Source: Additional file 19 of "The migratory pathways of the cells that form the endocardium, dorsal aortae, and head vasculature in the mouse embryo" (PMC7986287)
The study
The authors image Tal1 and Flk1 reporter mouse embryos, fixed and live, in three dimensions, to ask where the cells that line the first vessels and the heart come from.

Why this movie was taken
It is one of several manual-tracking versions of a single live recording, here concerning the endocardium (inner lining of the heart). The untreated embryo, about E7.5 at the start, is homozygous for Tal1-cerulean; Tal1 marks blood and endothelial cells and their progenitors. Cerulean is nuclear, so spots are nuclei, shown on a dark red to yellow-white intensity scale. Light sheet microscopy, one 3D volume every 11 min for 9 h 43 min, single angle; the stage was moved to follow the growing embryo. Green arrows mark chosen cells; green lines are their hand-made tracks, showing total displacement (tissue growth plus any movement of the cell itself). A = anterior, P = posterior, DA = dorsal aortae. Scale bar 50 µm.

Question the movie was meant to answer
Where do the Tal1-positive cells found in the endocardium come from, and what paths do they take?

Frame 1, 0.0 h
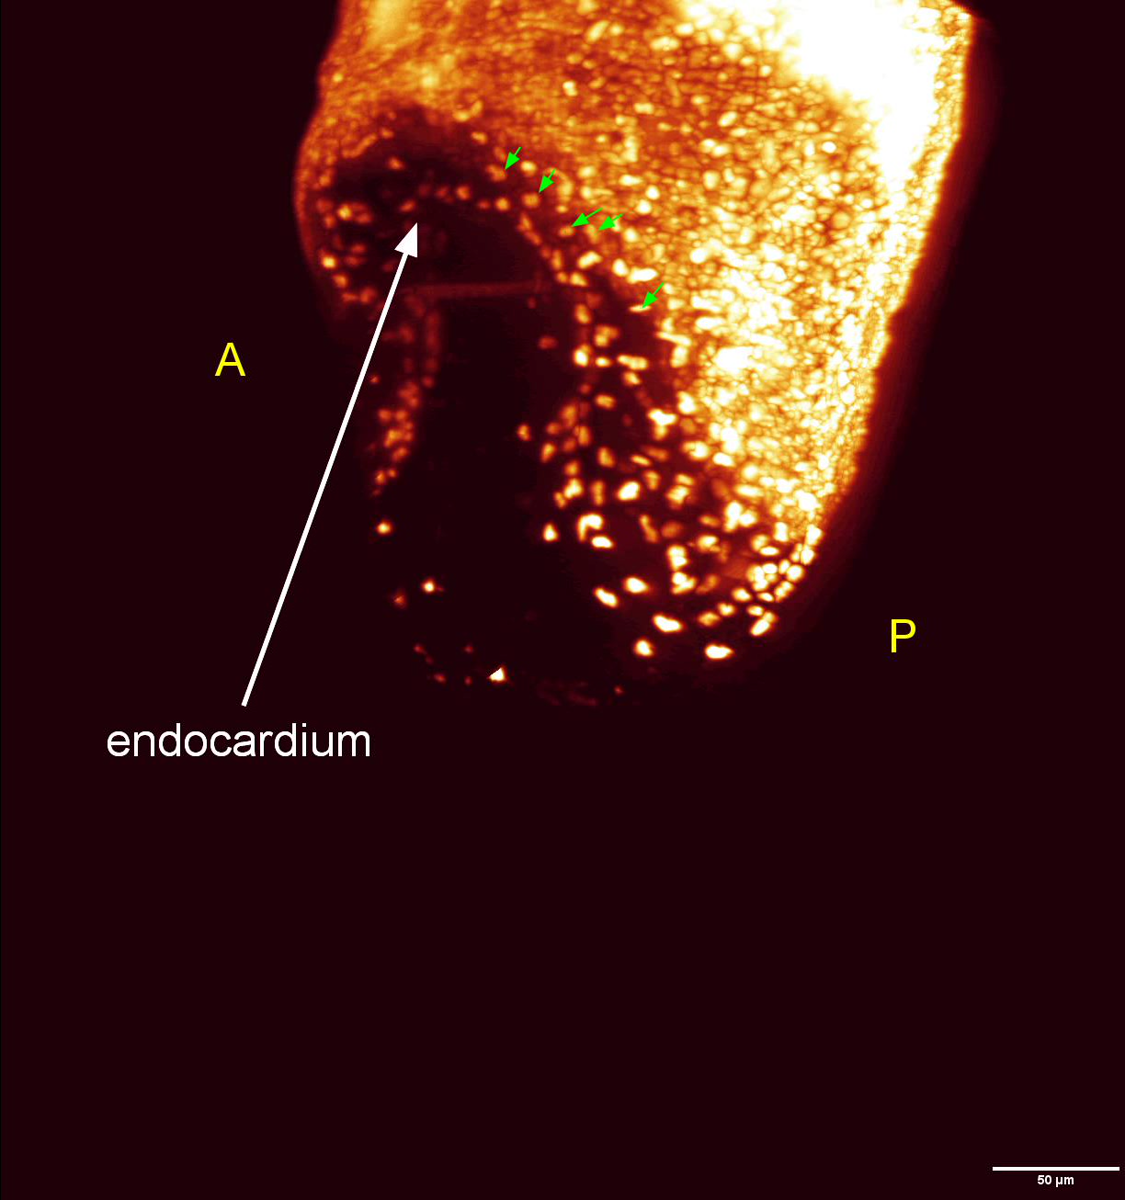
The embryo is building its first vessels and heart from mesoderm that left the primitive streak during gastrulation. From other work, Tal1 switches on in blood and endothelial progenitors: yolk sac mesoderm forms blood islands and vessels, while scattered embryonic angioblasts assemble into the dorsal aortae and the endocardium beside the cardiac crescent. Endocardial cells could arise by switching on Tal1 locally in heart-forming mesoderm, or by moving in from elsewhere, perhaps from a pool shared with the aortae or the yolk sac. Tracking should help separate these, although each track combines tissue growth with the cell's own movement.

At the start, the extraembryonic region is already packed with Tal1-positive nuclei, brightest on the posterior side, consistent with blood island formation. The embryonic part is much sparser. Discrete nuclei spread down its flank, more numerous and brighter posteriorly, and probably include angioblasts not yet joined into vessels. An arc of separate nuclei already links this flank with the anterior region labelled endocardium, so some Tal1-positive cells are there before tracking begins. The five marked cells lie along this arc, at the embryonic–extraembryonic border and posterior to the labelled endocardium. Their position makes a lateral contribution plausible, but one frame shows neither origin nor direction.

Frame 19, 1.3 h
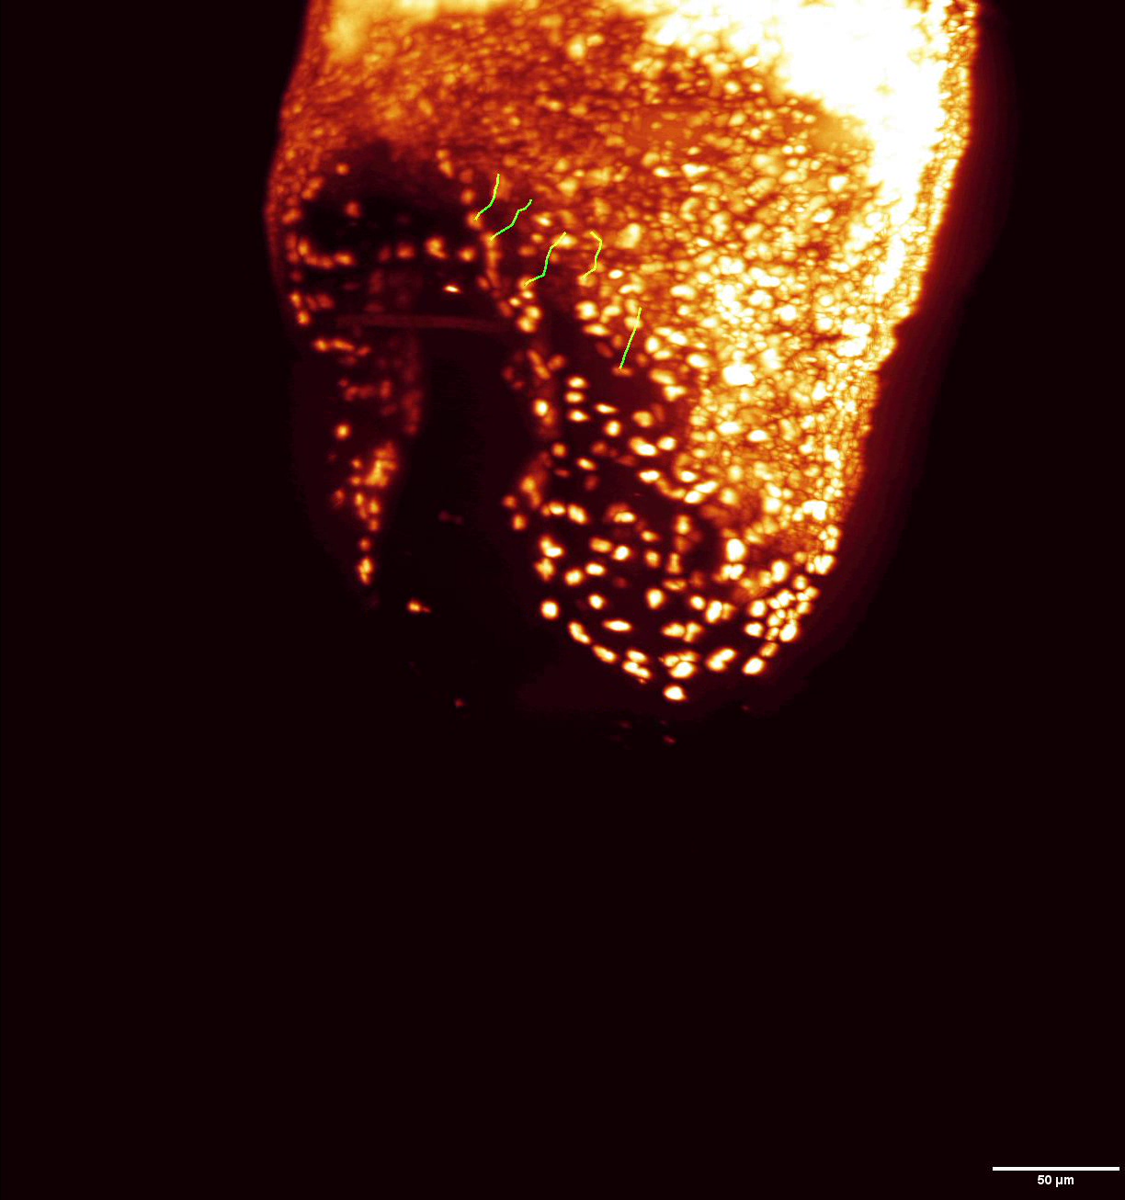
The tracked Tal1-positive cells are shifting from the extraembryonic border toward the embryonic flank and the side of the heart region. All five tracks run distally, with a smaller and more variable anterior component, covering roughly 20–25 µm in 1.3 h. The two most anterior cells start slowly and make much of their progress near the end, and they now sit at the lateral edge of the arc leading into the endocardial region. This supports a lateral contribution, but none of the five is clearly inside that region yet.

Much of this displacement is probably shared tissue movement: untracked neighbours and the distal end of the posterior population also shift distally, and the anterior wall bulges outward. The bends and unequal lengths of the tracks hint at some individual motility but cannot prove it. Meanwhile, Tal1-positive nuclei already in the anterior region form a more distinct transverse row, so the endocardial population is reorganizing before these cells reach it.

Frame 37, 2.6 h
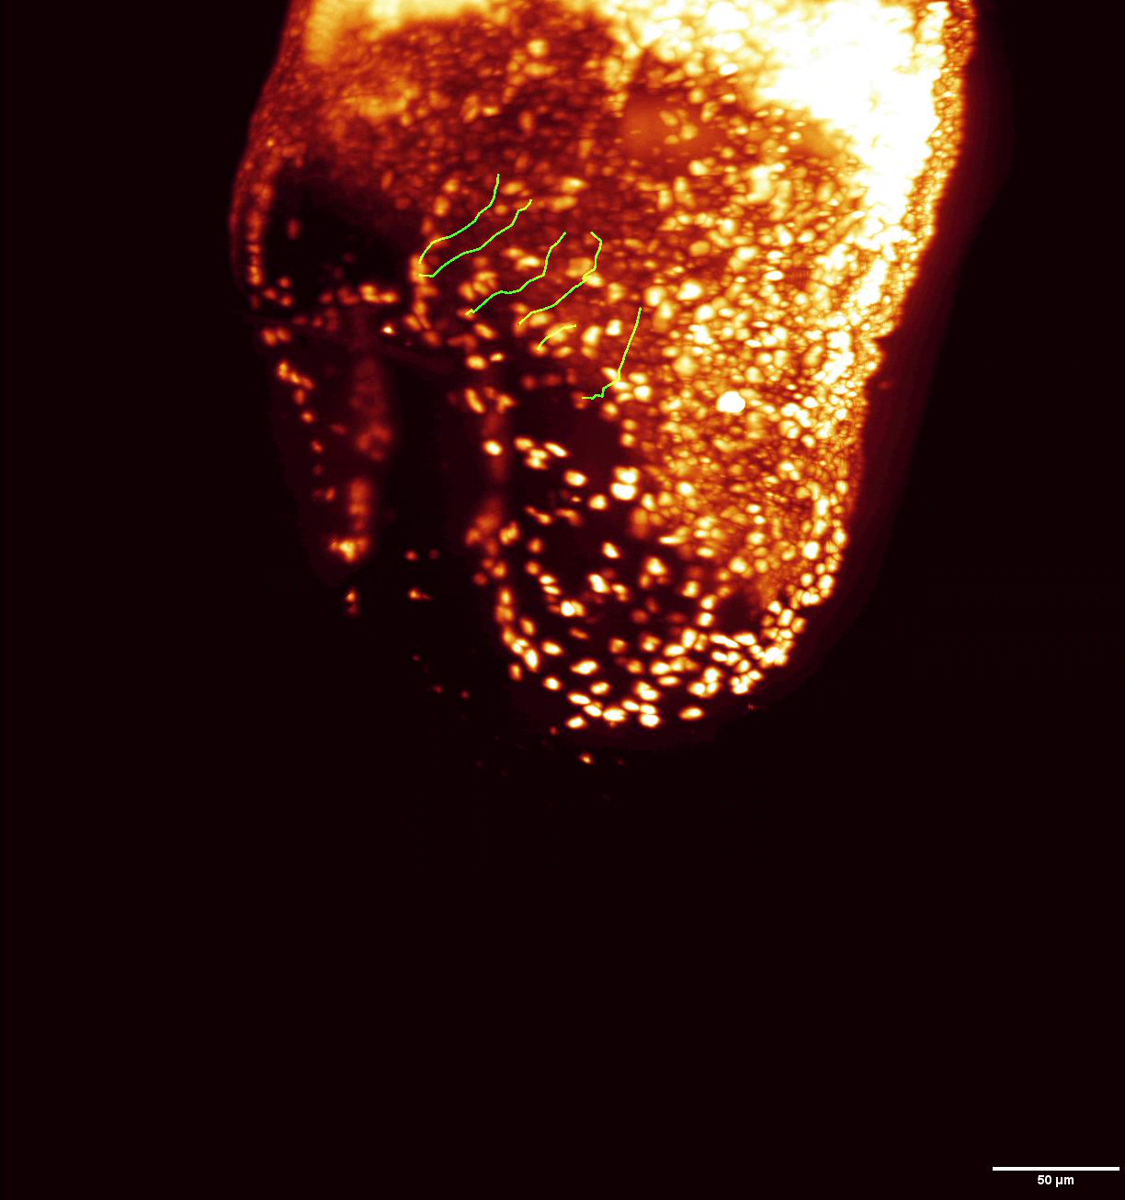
The tracked Tal1-positive cells now turn anteriorly, toward the labelled endocardium, instead of travelling mainly distally. The four more anterior cells cover roughly 25–32 µm in 1.3 h, slightly faster than before, while the most distal one runs distally and then hooks anteriorly, covering about 20 µm. The two leading tracks converge on the lateral end of the transverse row, the strongest sign so far of a lateral route into the endocardium, although a single view cannot prove that the two cells touch. A sixth cell, tracked only from about 2 h, follows the same heading.

The row itself and the nuclei along the near flank shift anteriorly and distally by similar amounts, and the anterior wall bulges further. Posterior-wall nuclei move only about 9 µm, mostly distally, so this is not simply a whole-embryo shift. Regional tissue growth or folding probably carries much of the stream; the converging leading tracks suggest some rearrangement in addition, possibly including active migration.

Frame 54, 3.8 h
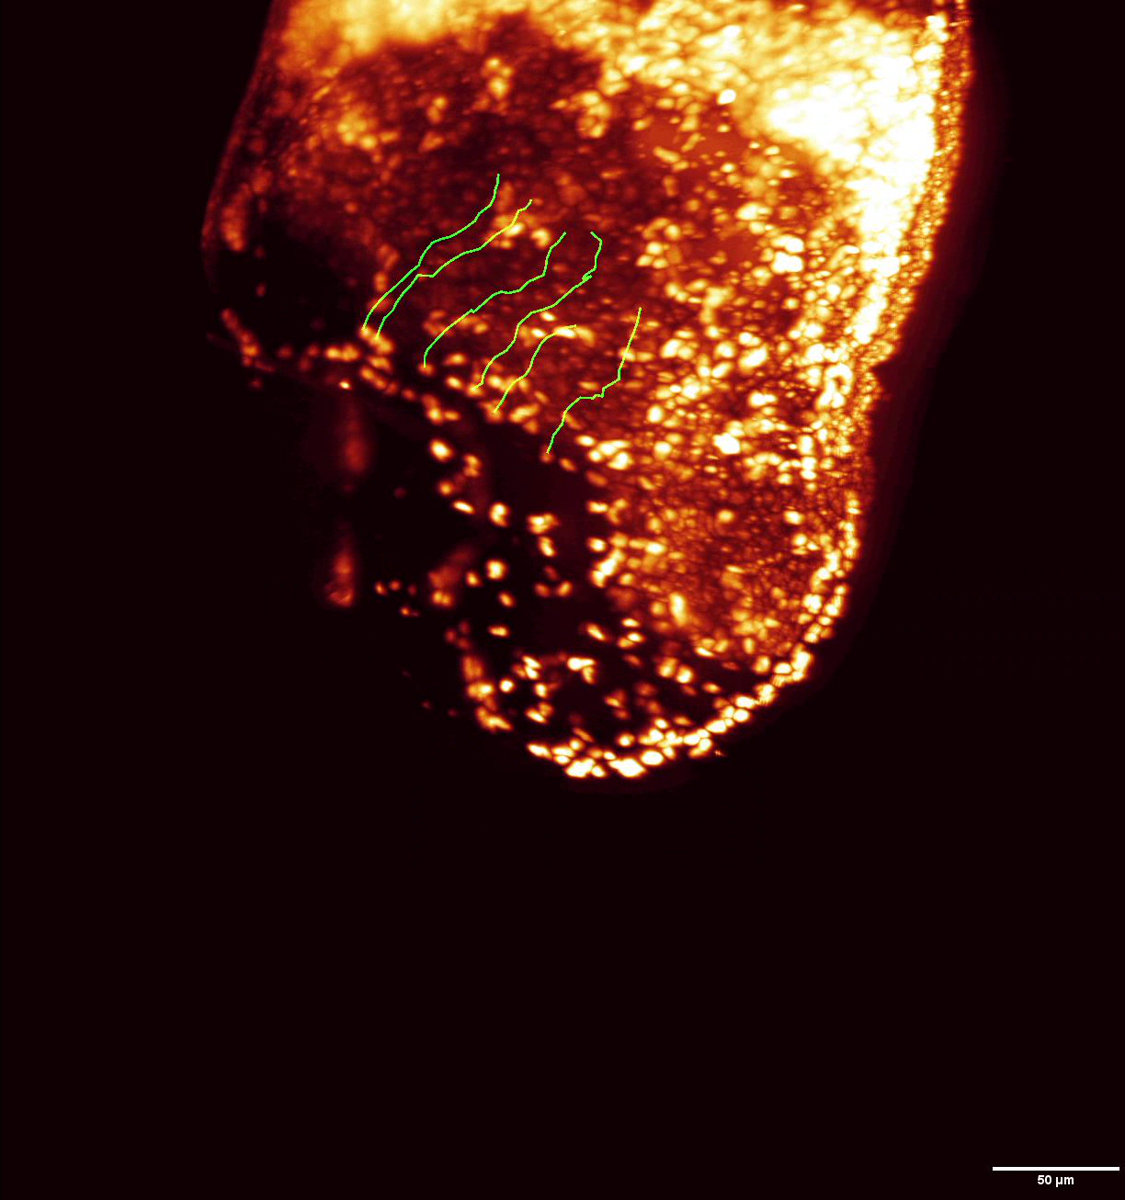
The tracked Tal1-positive cells advance together, keeping their order and roughly their spacing, so this interval looks more like transport within a moving tissue than separate cells racing to the heart. All six run anteriorly and distally on nearly parallel paths, covering about 26–33 µm, slowly at first and fastest near the end.

The leading pair now lies at the lateral end of the endocardial row, and with the cells behind them they line an oblique band joining it to the flank. That continuity strengthens the case for a lateral source. Yet the row itself moves ahead by a similar amount, so the leaders barely gain on it, and the earlier hint of rearrangement from their converging tracks is weakened.

The distal tip extends by about 20 µm, and nuclei along the posterior wall slide distally by about 13 µm although its outline stays put, so part of the distal flow is shared by the whole embryonic region. Only the heart side also swings anteriorly, which fits regional folding. The far-side column of nuclei blurs and hardly moves anteriorly, so slight rotation could contribute too. Active migration remains possible but is not separable here.

Meanwhile the scattered nuclei at the distal margin draw into a nearly continuous line, probably the forming dorsal aorta, although a curved sheet turning edge-on would look similar.

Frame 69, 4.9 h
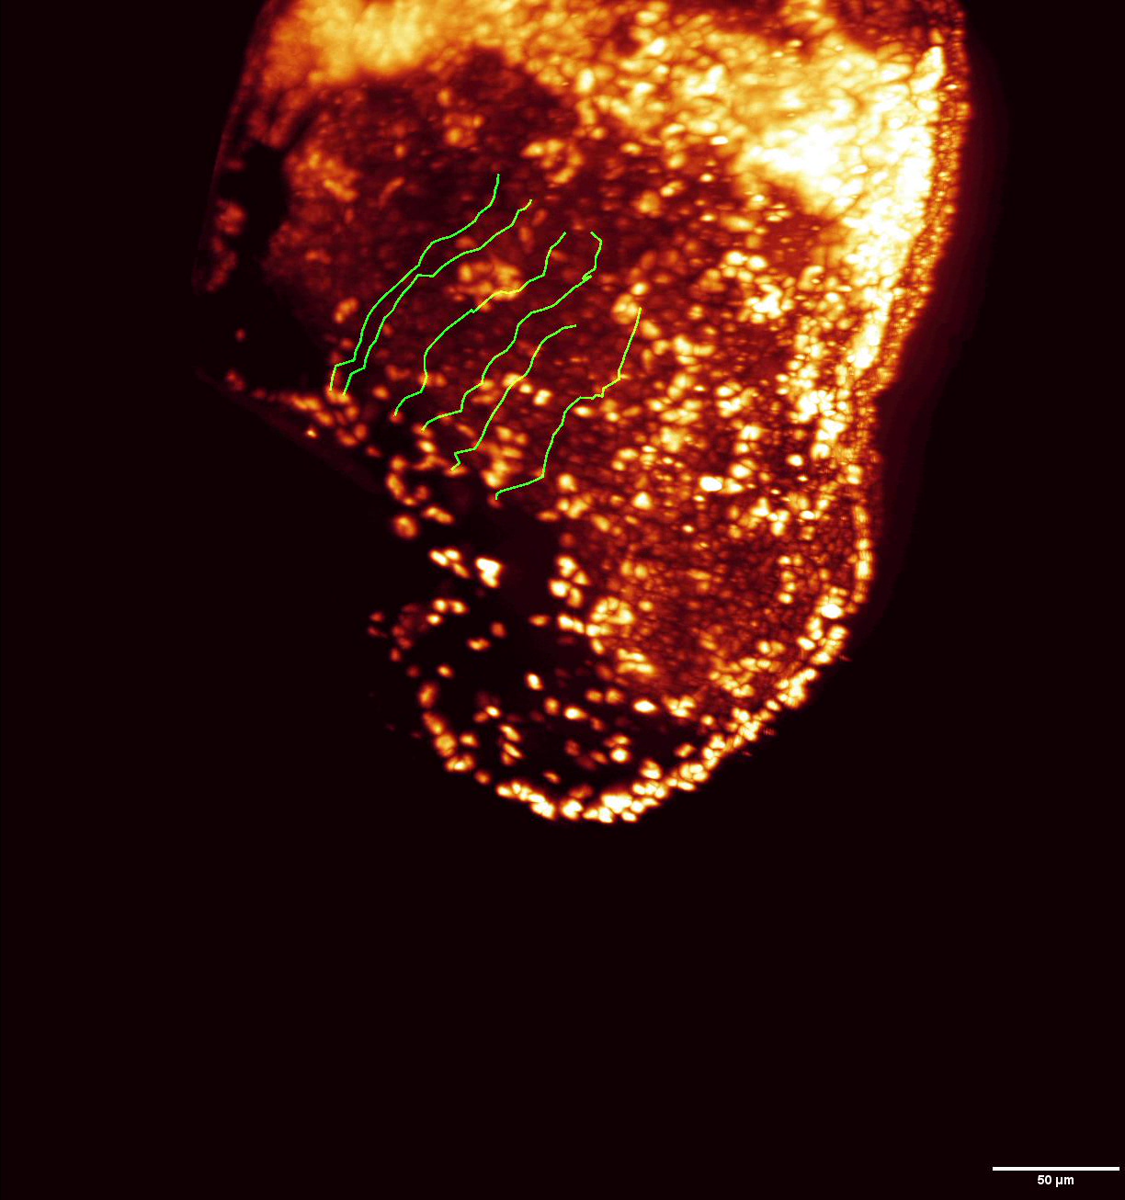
The tracked Tal1-positive cells keep travelling distally and anteriorly (about 23–29 µm each) with the tissue flanking the heart region, and much of this movement is clearly shared. All six tracks make an anterior step together within a single 11 min interval near 4.4 h, mostly pause, then resume distally. Such synchrony points to folding, a slight swing of the embryo or stage repositioning rather than six independent decisions to migrate. The distal tip also moves distally and anteriorly. Nuclei along the posterior wall slide about 15 µm, almost purely distally, so the distal part of the flow is widely shared while the anterior part belongs to the heart side.

Within this shared flow, the fourth cell from the front roughly halves its gap to the third and opens one from the fifth. This is a hint of local rearrangement, possibly active motility, though a change in depth could mimic it.

The endocardial row moves distally too, and the leading pair stays at its lateral end. The flanking cells therefore remain continuous with the endocardium, supporting a lateral contribution, but no tracked cell has clearly moved deep into the row. The blurred far-side column of nuclei fades from view, more probably hidden by depth or rotation than lost.

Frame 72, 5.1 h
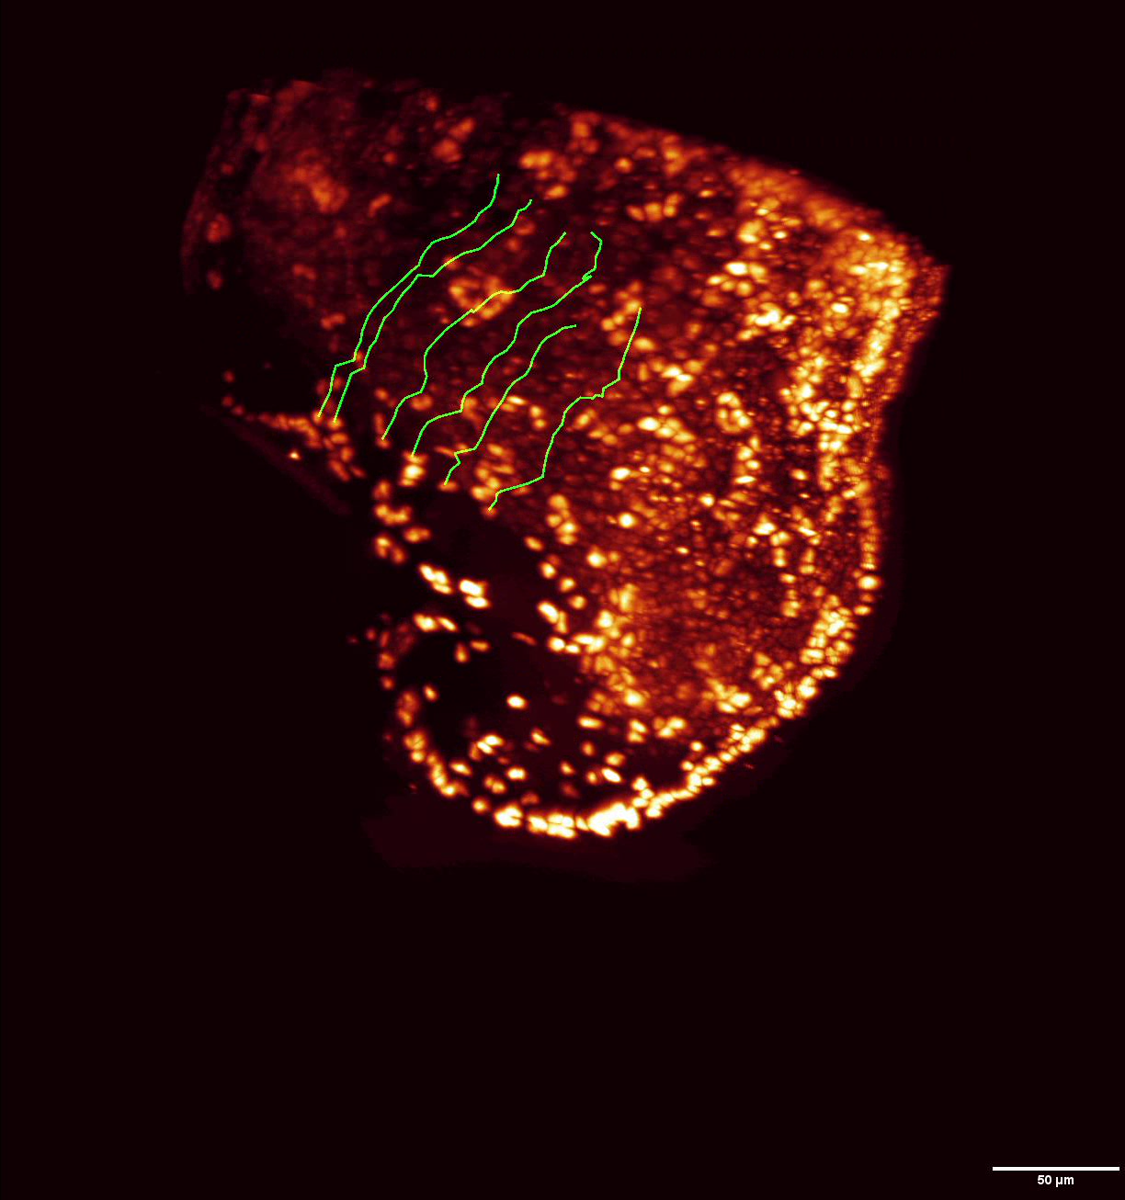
The heart-side Tal1-positive cells make a large shared step distally and slightly anteriorly, which is probably mostly a shift or slight swing of the embryo rather than a burst of migration. In a single 11 min interval the front four tracked cells each move about 10–11 µm, nearly in parallel, while the fifth covers about 7 µm and the sixth about 4–5 µm. Untracked nuclei in the endocardial row move by a similar amount to the front cells, so the leading pair stays at the row's lateral end and gains no ground. Near-flank nuclei shift about 8 µm, the distal tip about 7 µm and the posterior wall about 5 µm. This gradient fits rotation or regional deformation, on top of a general distal shift, better than pure translation.

The step coincides with a change in the imaged volume: the densely Tal1-positive extraembryonic tissue is abruptly cut off along an oblique edge, too fast for cell loss or Tal1 shutdown. The cells' unchanged order still supports continuity between flank and endocardium, but this interval adds no evidence of individual motility.

